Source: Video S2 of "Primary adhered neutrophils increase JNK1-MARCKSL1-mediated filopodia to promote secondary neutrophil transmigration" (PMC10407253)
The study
The authors image human neutrophils interacting with cultured, inflamed human umbilical vein endothelial cells (HUVECs), and test which endothelial signals and membrane structures influence how neutrophils adhere to and cross the monolayer.

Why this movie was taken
It is part of the basic live description of endothelial membrane during neutrophil transmigration, and shows the event from a different angle than Video S1. HUVECs were treated with TNFα overnight (about 24 h). The monolayer is a mosaic of cells expressing the membrane tag CaaX in two colours, shown green and cyan. Neutrophils added on top are magenta (DiD in the caption; the methods say CellTracker Red). Lattice light sheet microscopy, shown as one 3D surface-rendered view; volumes about 7.5 s apart according to the methods. Scale bar 3 µm. The printed clock runs from 0:00:00 to 0:01:24 in the usable frames, whereas the caption gives a total of 560 s; this mismatch is unresolved.

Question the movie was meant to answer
What does the endothelial membrane do, where and when, while neutrophils interact with the monolayer?

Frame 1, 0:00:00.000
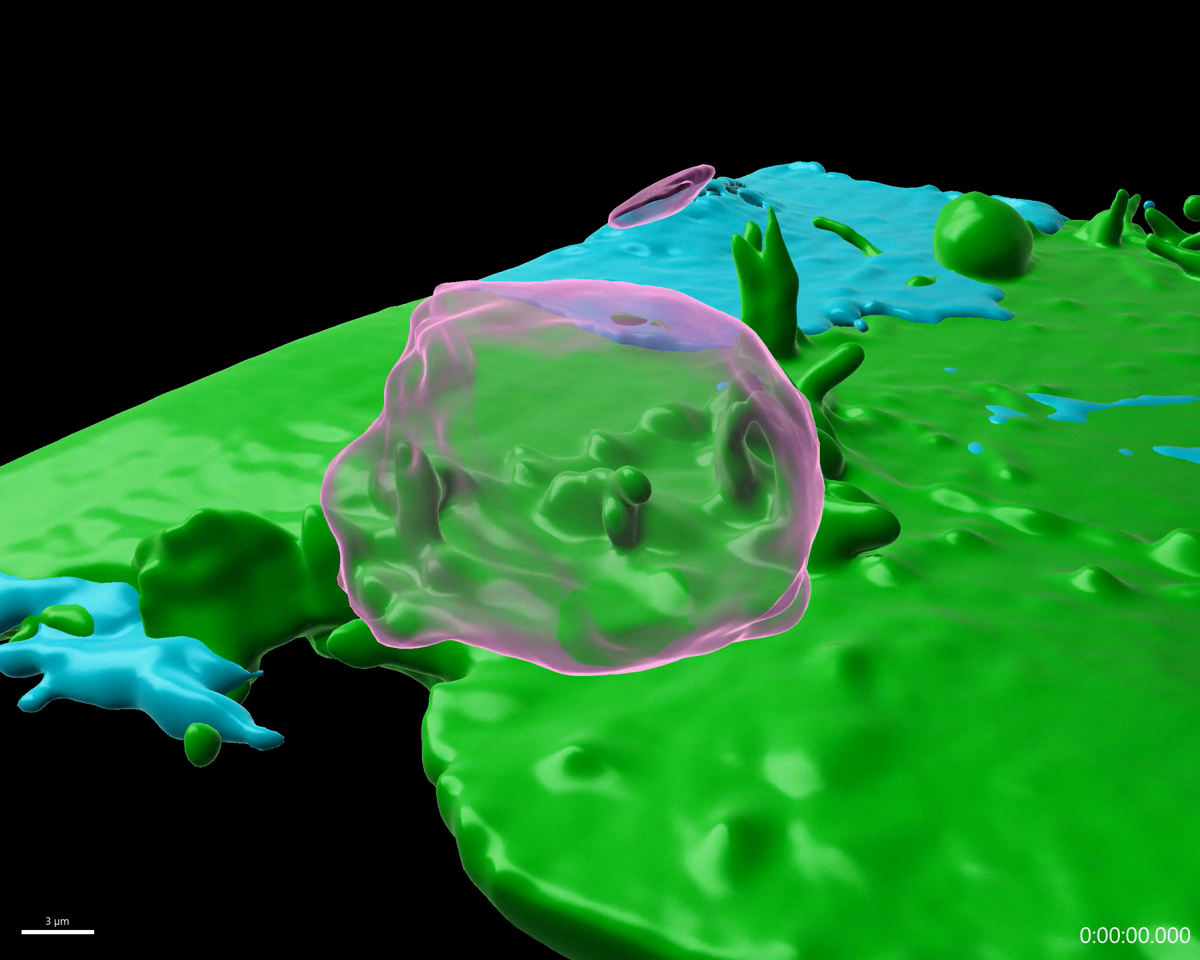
The endothelial surface is already sculpted into fingers and ridges around a neutrophil, which appears to be resting on it, still largely above the monolayer. In a vessel, TNFα makes endothelium display E-selectin, ICAM-1 and VCAM-1. Neutrophils are caught, adhere firmly through β2 integrins, crawl, and usually cross at cell-cell junctions. In other work, ICAM-1 clustering beneath the leukocyte drives endothelial actin to raise membrane around it as docking structures or cups. CaaX anchors its fluorophore to the plasma membrane, so this movie reports where endothelial membrane goes, not which adhesion molecules or actin act there; the two-tag mosaic helps show which cell contributes it.

Here, upright projections several micrometres tall from one endothelial cell are visible through the neutrophil outline and along its flank. They probably press against or indent its body, but this single view cannot separate that from lying behind it. The neutrophil sits beside a notch in the endothelial edge, with a differently tagged neighbour's processes nearby: possibly a junctional gap, or membrane too thin to be rendered. Similar fingers stand far from this neutrophil, so inflamed endothelium may make them without current contact. The open question is whether they guide, hold or merely accompany the crossing.

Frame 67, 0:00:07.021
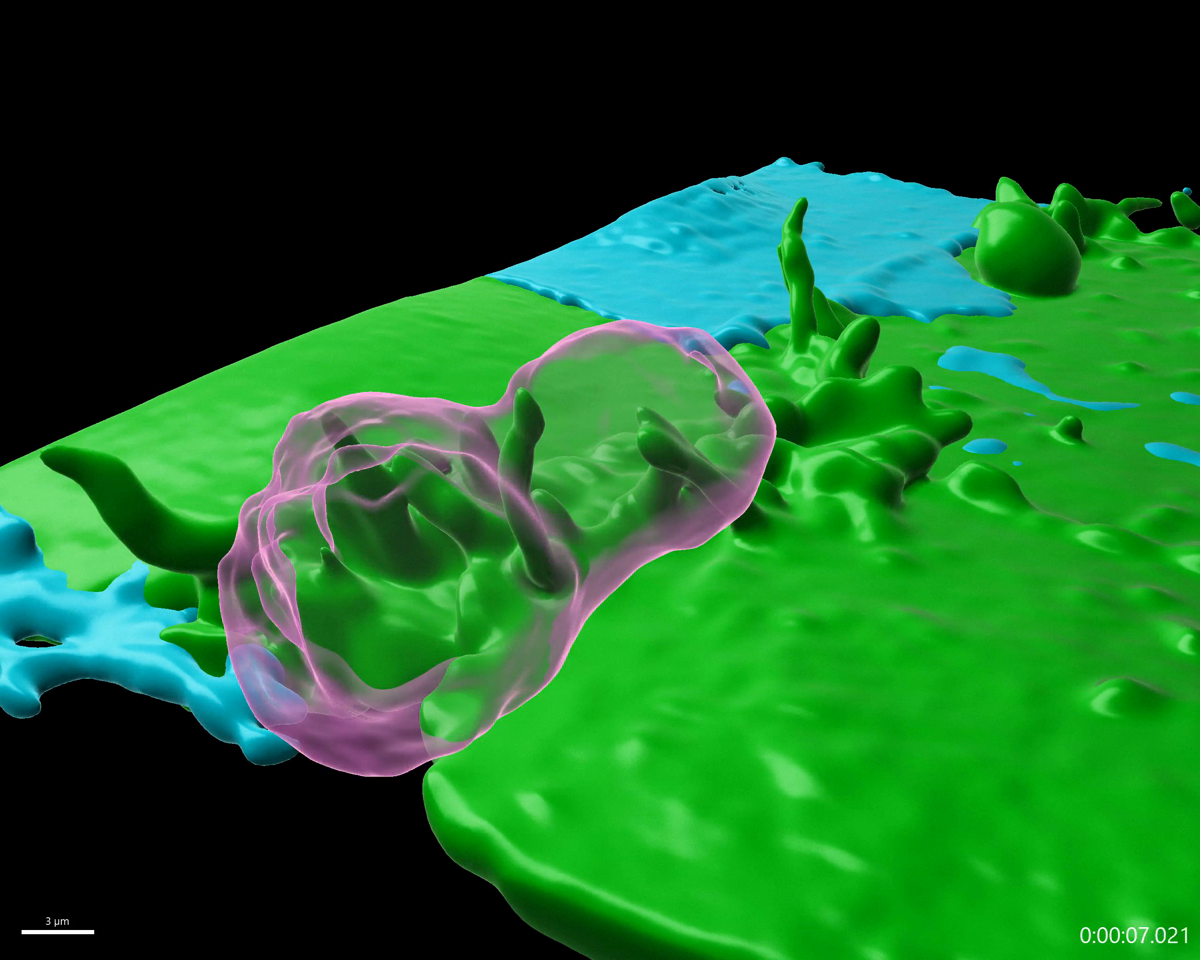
The neutrophil is crawling and probing rather than resting, as I first suggested. It first retreated from the notch along the endothelial surface, then reversed and pushed a broad lobe back over it. That lobe now overlaps the differently tagged neighbour's processes, and a waist joins it to the rear lobe. Its own actin and myosin probably drive these shape changes. The waist could mark squeezing at a junction, but could equally be a crawling shape; passage beneath the monolayer is not shown. Several micrometres of travel in seconds is implausibly fast for crawling, so the clock probably understates elapsed time.

The endothelium changes just as actively. While the neutrophil was away, folds and fingers from one endothelial cell reached across much of the notch, so it is not a fixed hole. Now a tall finger stands at the waist, a curved one flanks the leading lobe, and others remain exposed behind the rear. Membrane thus remodels without overlying neutrophil, though earlier contact may have triggered it; whether it confines the cell remains unclear.

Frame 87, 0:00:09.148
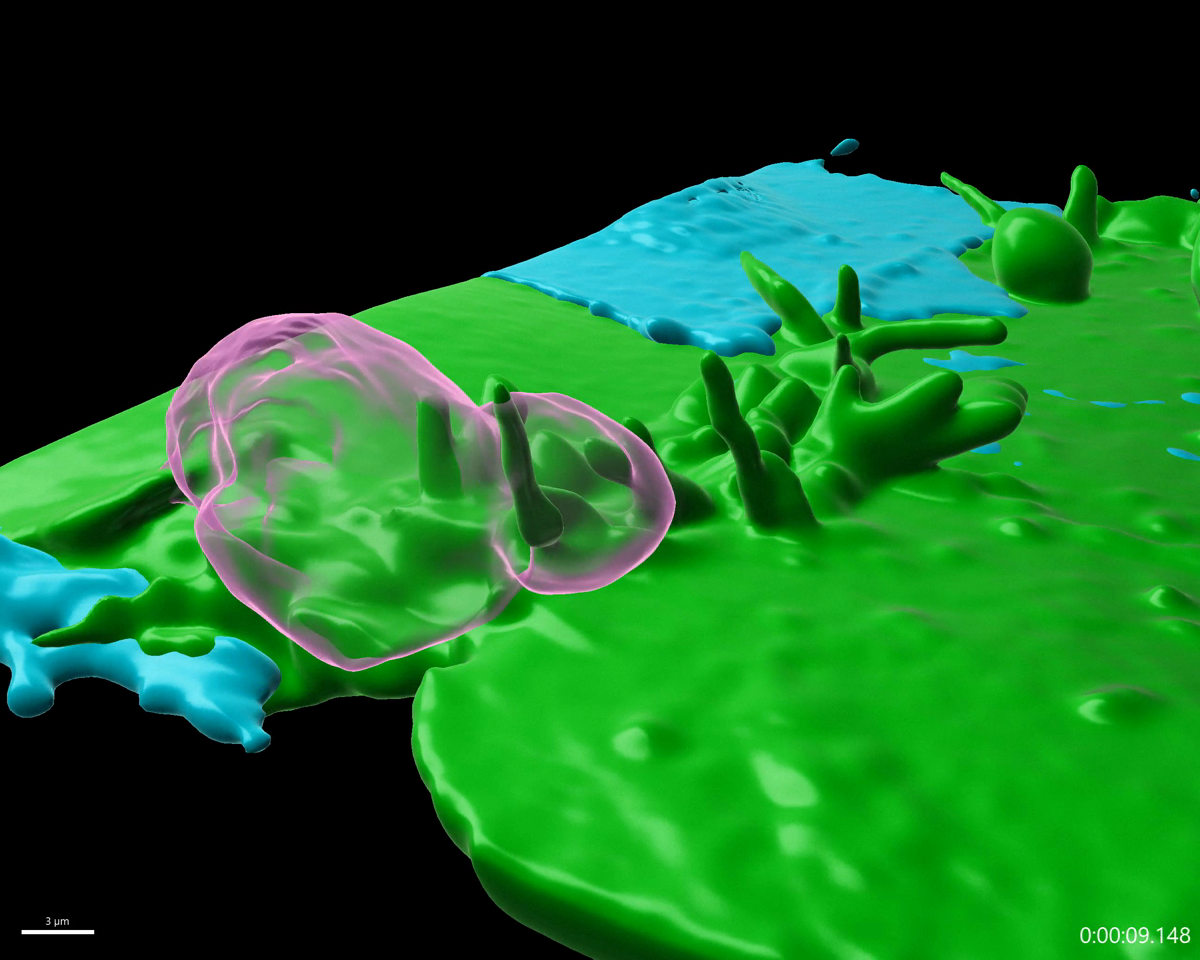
The neutrophil is shifting its bulk forward and drawing in its rear. The waist vanished as the cell briefly became a tapered body, then formed again with a larger leading lobe and a smaller trailing one. Actomyosin contraction at the rear probably drives this. Because the waist reversed, it is unlikely to be a fixed pore, yet an endothelial finger stands at it again, so membrane may be pressing locally. The leading lobe has also swung off the tip of the neighbour's process and still lies above endothelium, so descent is not evident. The rear retreats about 5 µm; stretching the clock to the caption's duration makes that roughly 14 s, plausible for a neutrophil.

Behind the rear, low folds have grown into a cluster of several-micrometre fingers, probably by actin-driven extension, though nothing here labels actin. Ahead, the curved finger has lowered, while endothelial membrane spans more of the notch. Endothelium thus rebuilds on both sides; the trailing fingers could be following the rear or remodelling independently.

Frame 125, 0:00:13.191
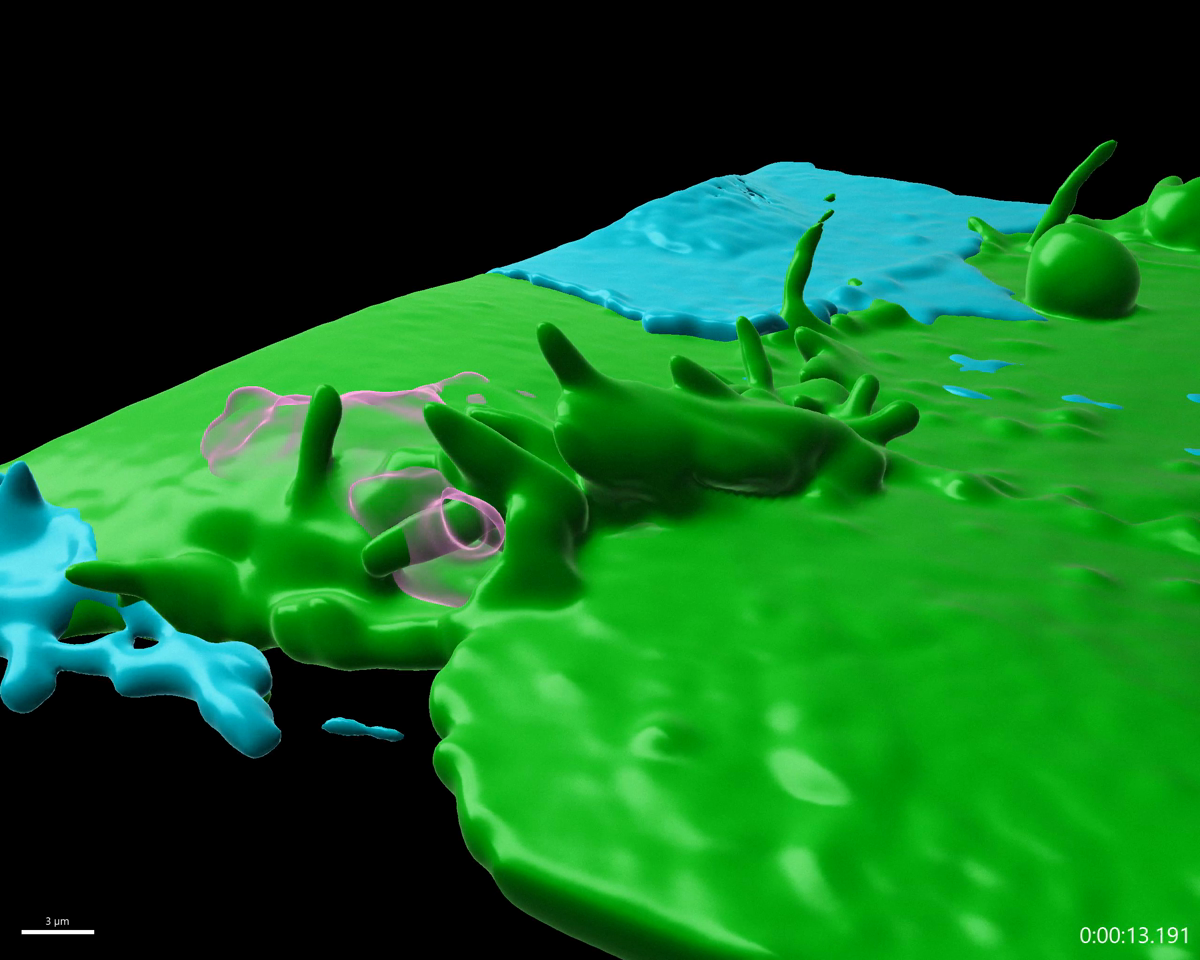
The neutrophil is probably now slipping beneath the endothelium. It first stretches into one long body, then withdraws the lobe I had called leading, so that lobe was not the front of the descent. The body above the monolayer collapses toward the notch region over two volumes, roughly 15 real seconds, and wide neutrophil contours are left flush with the endothelial surface beside it. A cell flattened just under a thin endothelial sheet would look like this where its label breaks through the rendered surface. Fragments left on top remain possible, and no body is seen below, so crossing is still inferred. In other work, neutrophils cross beneath membrane that one cell protrudes at the junction, and keep crawling under that cell (PMC8437435).

Endothelial membrane marks the same spot. An arch with an opening rises within the neutrophil outline, the first structure here resembling a portal; the neighbour's tag shows through it. As the neutrophil shrinks, the arch gives way to separate fingers, one ringed by a neutrophil remnant. Low ridges fill more of the notch, while fingers alongside merge into a thick ridge. Actin-driven remodelling could be closing the passage, but closure is not yet demonstrated.

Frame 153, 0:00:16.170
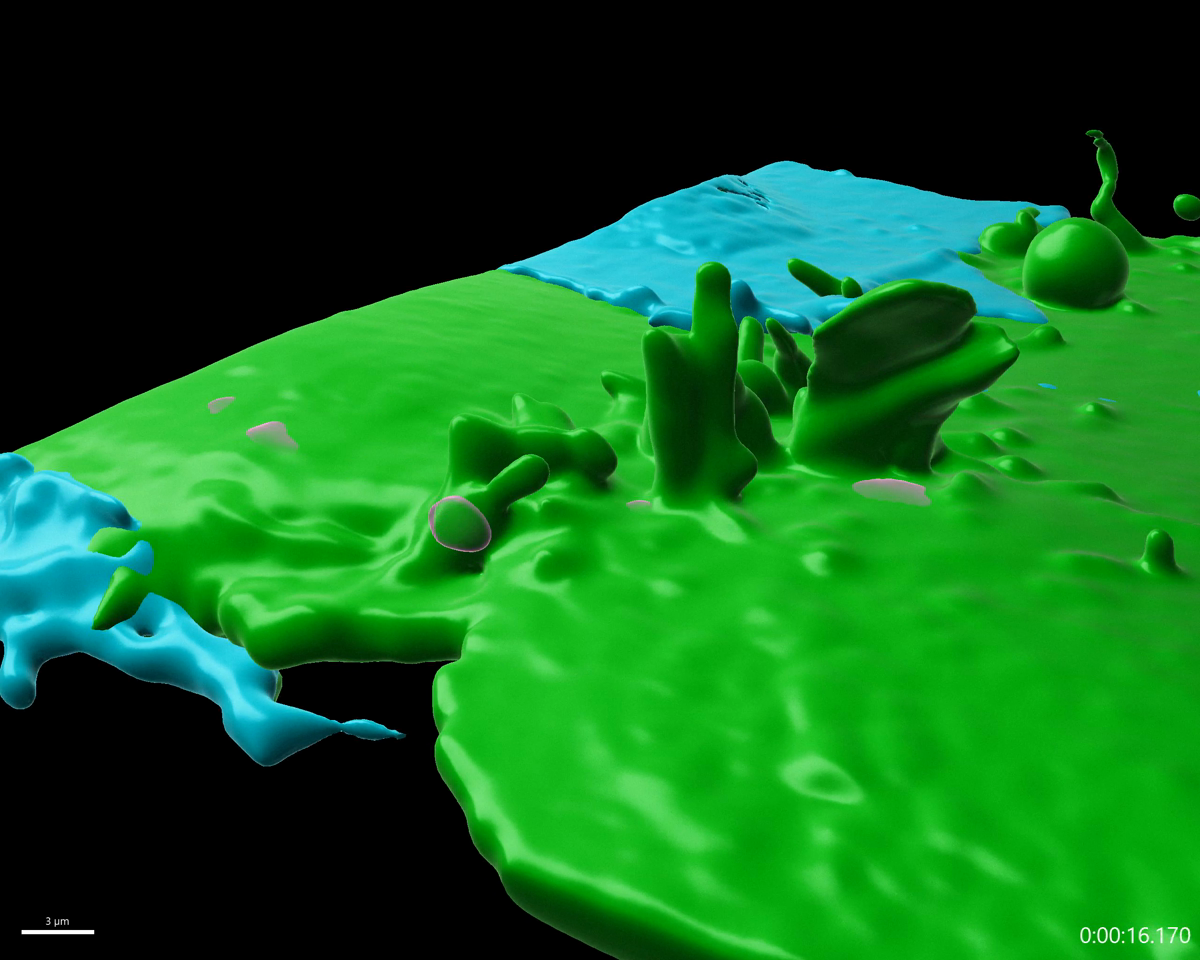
The neutrophil has probably left the apical surface. The contours lying flush with the endothelium shrink to slivers, and one ring still surrounds an endothelial finger near the notch. New neutrophil patches appear, also flush, at the bases of tall folds several micrometres from that finger. This would fit a spread body beneath the monolayer pressing up until its label breaks through the rendered surface, though residual fragments or another neutrophil remain possible.

Endothelial activity has shifted the same way. The thick ridge opens into a branched fold across the cell's upper surface, flops into a low sheet with a long tail, then gives way to upright fingers and a broad curved sheet. These turnovers, probably within about 20 real seconds, resemble actin-driven dorsal ruffles. The ridge was therefore transient and is poor evidence for closure. Fingers over the notch have mostly lowered, but the gap at the endothelial edge persists even as the neighbour's process lengthens toward it. Ruffling may follow the neutrophil below, or be independent.

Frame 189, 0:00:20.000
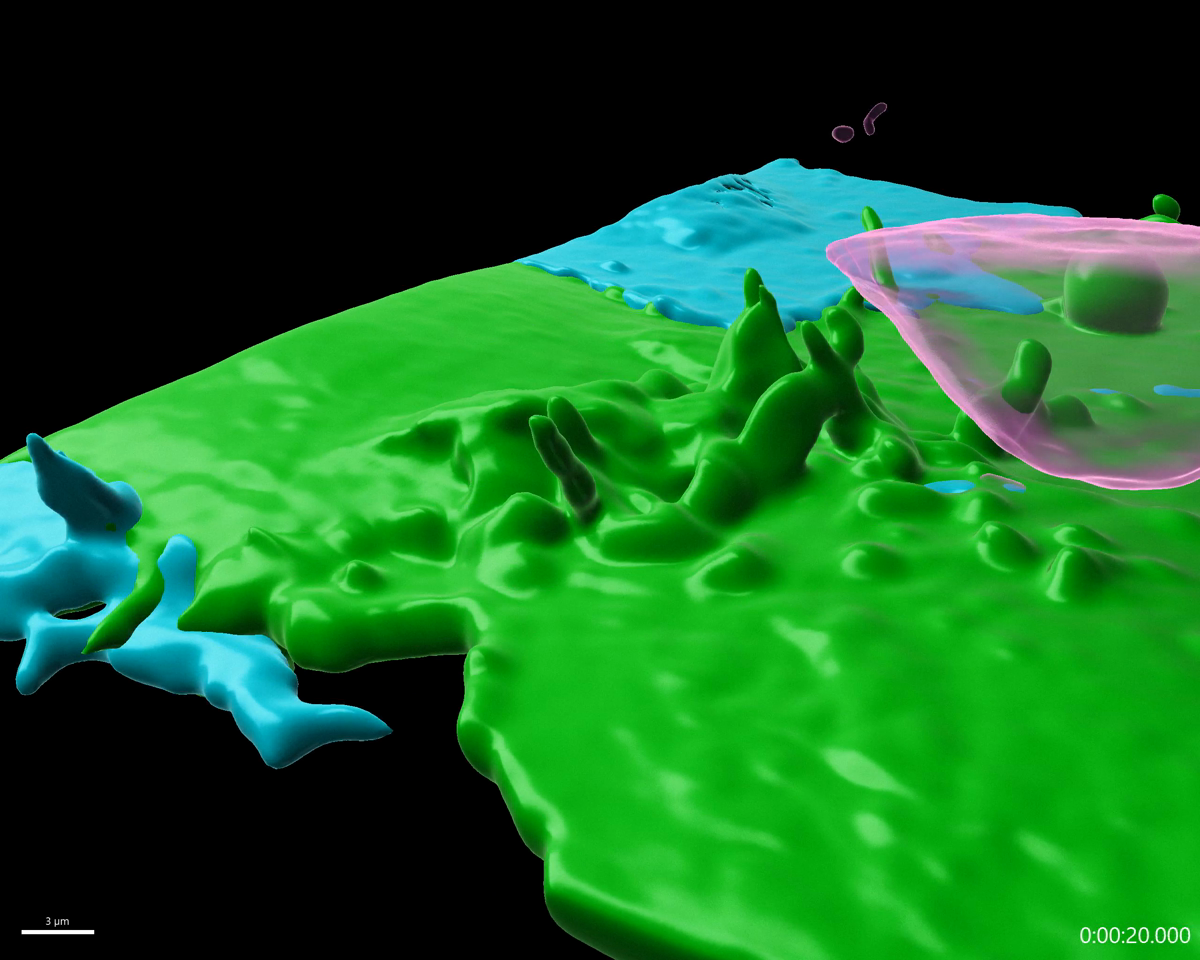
A second neutrophil arrives above the endothelium and travels away from the notch. It appears within one volume over the endothelial edge, while the first cell's ring at the notch and flush contours beside the folds stay where they were, so it is a separate cell and does not undo the earlier crossing. Arrival from the fluid above is likelier than emergence, because a full-sized body appears at once. It is irregular and perforated at first, perhaps because it moves while each volume is scanned, then becomes smooth and bowl-shaped. It crosses the finger cluster in steps of up to roughly 10 µm per volume, over 70 µm/min on the stretched clock, which is too fast for crawling; rolling or loosely tethered drift seems likelier.

The tall curved sheet had collapsed before this body reached it. Fingers visible through the cell remain as a clustered mound with low knobs, so they do not stop it, and the cell's outline is not shown to be indented by them. The neighbour raises new short processes beside the notch, whose gap stays open.

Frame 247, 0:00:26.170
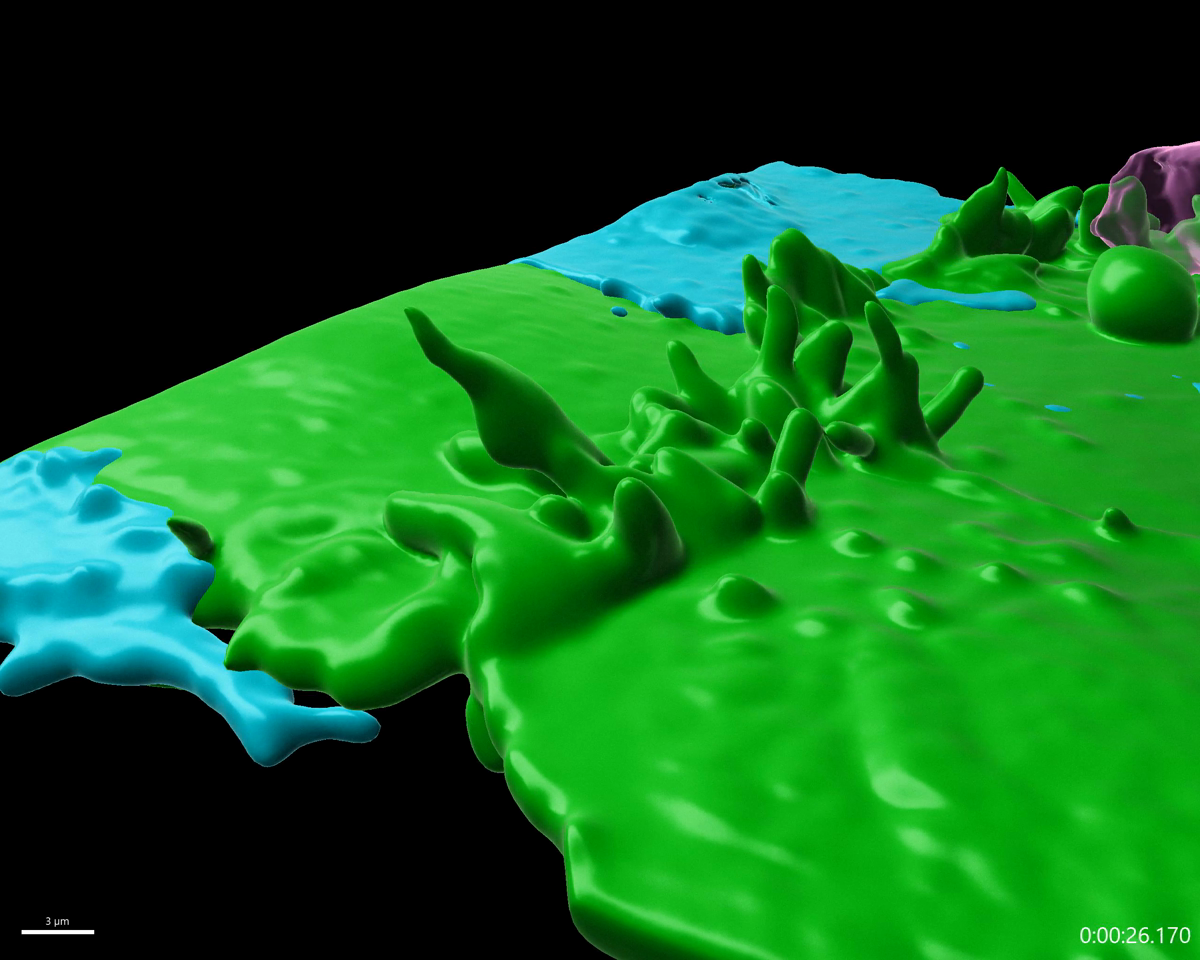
The endothelium keeps ruffling vigorously with no neutrophil visible on top of it, so ongoing contact is not needed to sustain this activity; a lasting response to earlier contact, a poorly rendered cell below, or TNFα activation alone could explain it. The fingers the smooth neutrophil passed over lengthen, merge into a broad ridge, then throw up a tall sheet that narrows into a leaning blade. This takes roughly 40 s on the stretched clock, fitting actin-driven dorsal ruffling.

At the notch, the endothelial cell spreads a low lamella toward its neighbour, whose upright processes settle into a broader sheet as a small opening in it fills. The two cells now meet more extensively, possibly resealing the junction, although the outer gap remains. The neutrophil remnants there are gone, which does not show where that cell went.

The drifting neutrophil moves almost out of view, slows, and comes partly back, now wrinkled, beside newly clustered endothelial fingers. It is probably the same cell throughout, since some of it is seen in almost every volume; its slowing suggests it has begun to hold on there. A rounded endothelial dome nearby persists throughout, perhaps a bleb.

